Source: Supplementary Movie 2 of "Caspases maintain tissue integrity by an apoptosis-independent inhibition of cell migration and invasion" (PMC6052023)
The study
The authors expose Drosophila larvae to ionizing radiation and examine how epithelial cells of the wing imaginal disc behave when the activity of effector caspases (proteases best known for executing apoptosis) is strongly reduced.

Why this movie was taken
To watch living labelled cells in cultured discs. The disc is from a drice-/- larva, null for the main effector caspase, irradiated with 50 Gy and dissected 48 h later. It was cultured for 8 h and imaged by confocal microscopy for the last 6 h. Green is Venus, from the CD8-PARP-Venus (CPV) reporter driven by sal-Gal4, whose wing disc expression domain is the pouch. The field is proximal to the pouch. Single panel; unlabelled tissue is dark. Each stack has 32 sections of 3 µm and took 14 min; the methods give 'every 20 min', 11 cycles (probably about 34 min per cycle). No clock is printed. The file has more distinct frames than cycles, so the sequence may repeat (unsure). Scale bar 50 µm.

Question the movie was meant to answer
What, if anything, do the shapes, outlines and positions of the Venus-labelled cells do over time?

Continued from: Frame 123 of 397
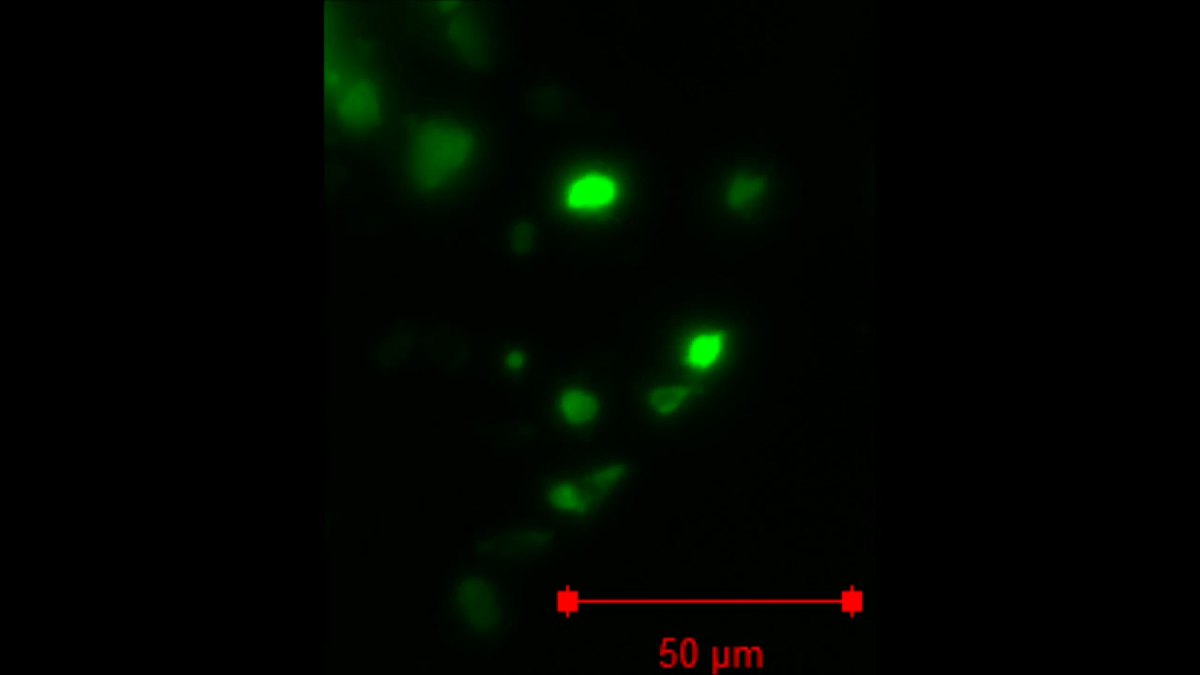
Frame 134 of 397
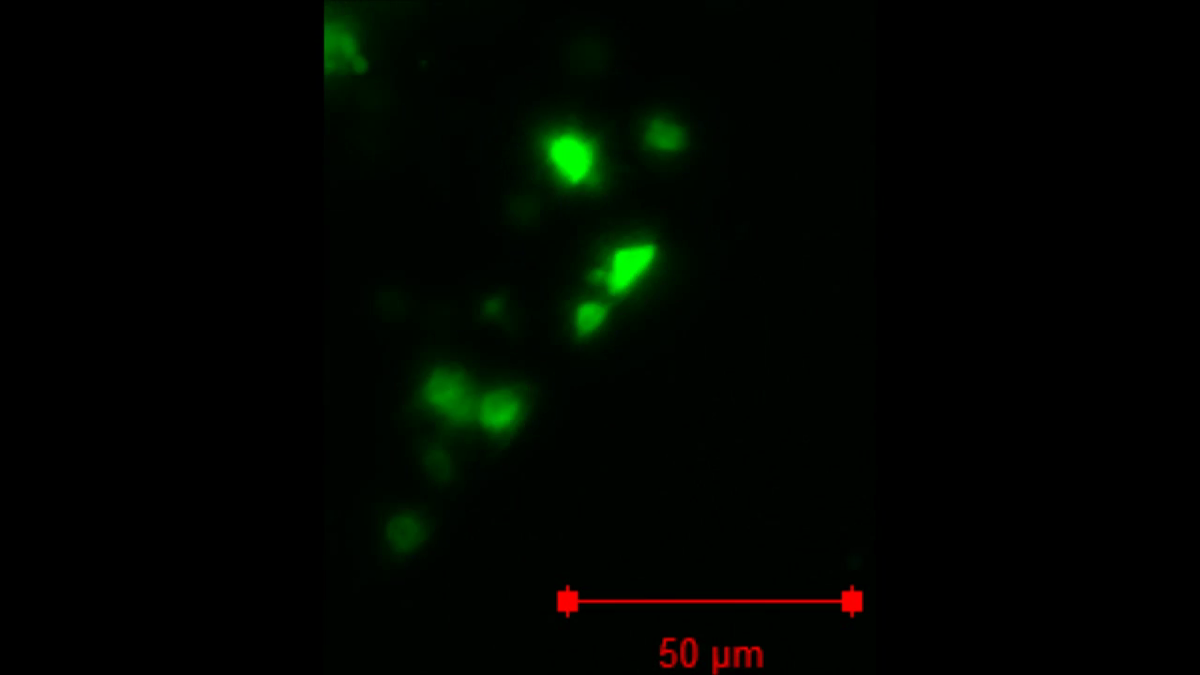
The cells did not reorganize this abruptly: the film has looped to its start, where the wedge-shaped cell again has its side protrusion or fragment and the close pair sits together. The useful comparison is therefore between the series' beginning and end.

Over roughly 6 h, the wedge-shaped cell, its small neighbour, the tapered partner and the two dimmer cells beyond it shifted about 18–21 µm in nearly the same direction, almost all of it in the first 3.5 h, so most of their travel was shared tissue drift or deformation that then faded. Relative to them, the former migrant moved about 15 µm, leaving its partner's side and closing on the small neighbour from about 28 to 16 µm. That averages near 2.5 µm/h, below its earlier burst, and smooth stretching of the tissue does not account for it, though pushing by unlabelled cells remains possible.

The brightest cell lagged by about 13 µm, but adjacent dim cells lagged too, so uneven deformation may explain it. The lobe that parted from the large labelled mass ended about 18 µm from it, up from about 9, with nearly 4 µm gained after the shared drift had faded; it is a second, weaker candidate for individual movement. The labelled cells thus share vigorous shape change, while only one shows strong evidence of migrating on its own.

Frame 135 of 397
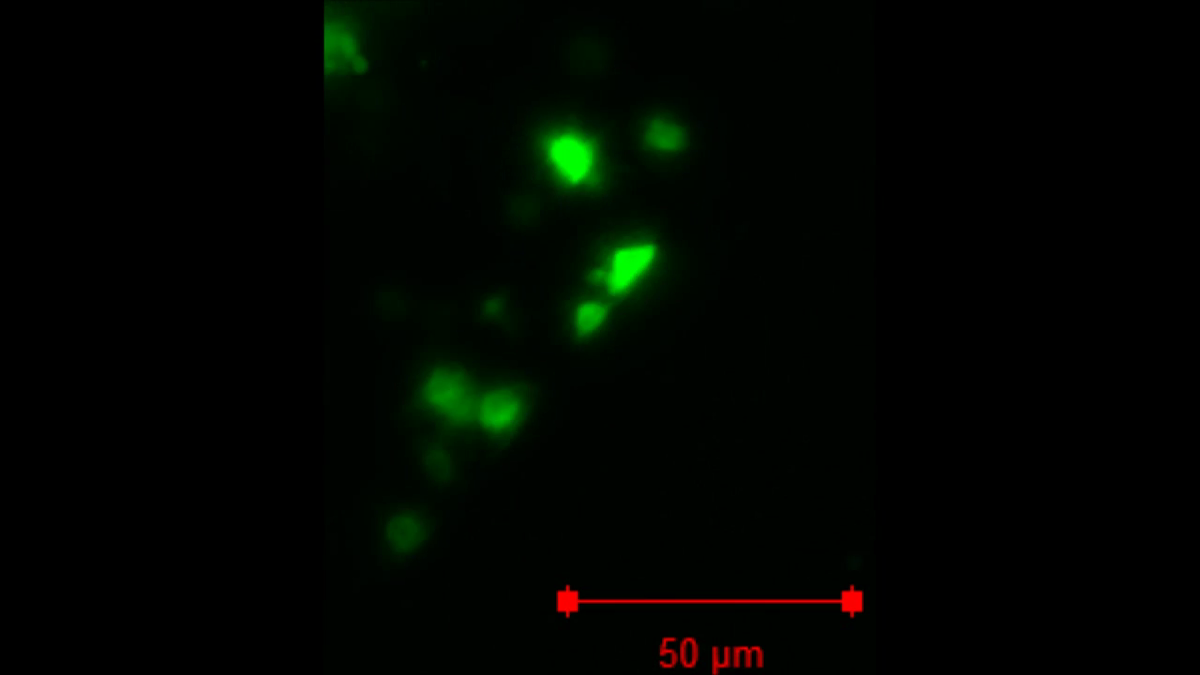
The labelled survivors show no change: the wedge-shaped cell keeps its side protrusion or adjoining fragment, the close pair remains together, and every other cell holds its outline and position. This is almost certainly the same imaging cycle shown again after the loop, so the stillness says nothing about whether protrusion or migration paused. It does set the limit on what can be resolved: with one stack probably every 34 min or so, projections that extend and retract within a few minutes, as actin-driven ones often do in other cells, would be missed between cycles. Any repeat of the former migrant's path from here would be the same event replayed, not independent evidence that these cells migrate.

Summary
Normally, 50 Gy would send many wing disc cells through Dronc and Drice into apoptosis. Without Drice, damaged cells can survive, and in other studies "undead" disc cells accumulate F-actin and sustain JNK signalling [PMC9754590], which can promote motility. Here about ten Venus-labelled cells proximal to the pouch persisted for roughly 6 h (frames 1–133, about 34 min per cycle; later frames replay this series) without visibly fragmenting. From the first step, at about 0.5 h, their outlines changed. Lobes and short projections came and went, while several tapered tips lasted for hours or re-formed along one axis. About half the cells were carried 17–21 µm together, mostly in the first 3.5 h, while those around the brightest cell lagged, so drift and uneven deformation dominate. Between about 2.3 and 3.4 h (frames 50–74), one cell travelled about 9 µm on a different course, leaving its partner. By about 4 h it drew in its rear and rounded up, then slowed. Over the same hours the partner and the small neighbour sent out long processes, and a lobe of the large labelled mass parted from it, separating from about 9 to 18 µm (frames 26–123). Actomyosin probably drives this, but was not labelled.

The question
The movie answers the question partly. Shape change is clear: frames 1, 38, 74 and 123 show labelled cells gaining and losing projections, tapering, elongating and rounding. Position is less clear, because most displacement was shared. Relative to its neighbours, one cell moved about 15 µm, elongating by frame 74 and rounded by frame 123, and smooth stretching of the tissue does not account for it; this is strong but single-cell evidence for migration. The lobe looks like a separate body by frame 123, but it may be one cell or several, and overlap in depth could have hidden an earlier gap. The brightest cell's lag could be uneven deformation. No cell was seen crossing the pouch boundary, which is not marked, and unlabelled neighbours are invisible. With neither a Drice-positive nor an unirradiated comparison, the movie cannot attribute the behaviour to caspase loss or radiation.

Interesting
First, tips of several cells point along a shared axis, and the dim cell beyond the partner also stretches along roughly that axis by frame 123. This could reflect a guidance cue, tissue tension or packing; I am fairly sure of the alignment, not its cause. Marking all membranes and the basal lamina, then laser-cutting the tissue, would separate these.

Second, the small neighbour sends a thin process toward the wedge-shaped cell (frame 74), the former migrant ends about 12 µm closer to that neighbour, and the brightest cell and the parting lobe approach by about 8 µm after frame 74. Survivors may sense or attract each other, though chance is quite possible with so few cells. Tracking many pairs, with faster imaging and actin and JNK reporters, would test it.

Third, the former migrant made one burst of elongated travel, then rounded up and nearly stopped. This could be one round of extension and rear contraction; my confidence is moderate, as tilting through depth could mimic rounding and no second burst was seen. Myosin imaging in three dimensions, with Rho kinase inhibition, would test it.

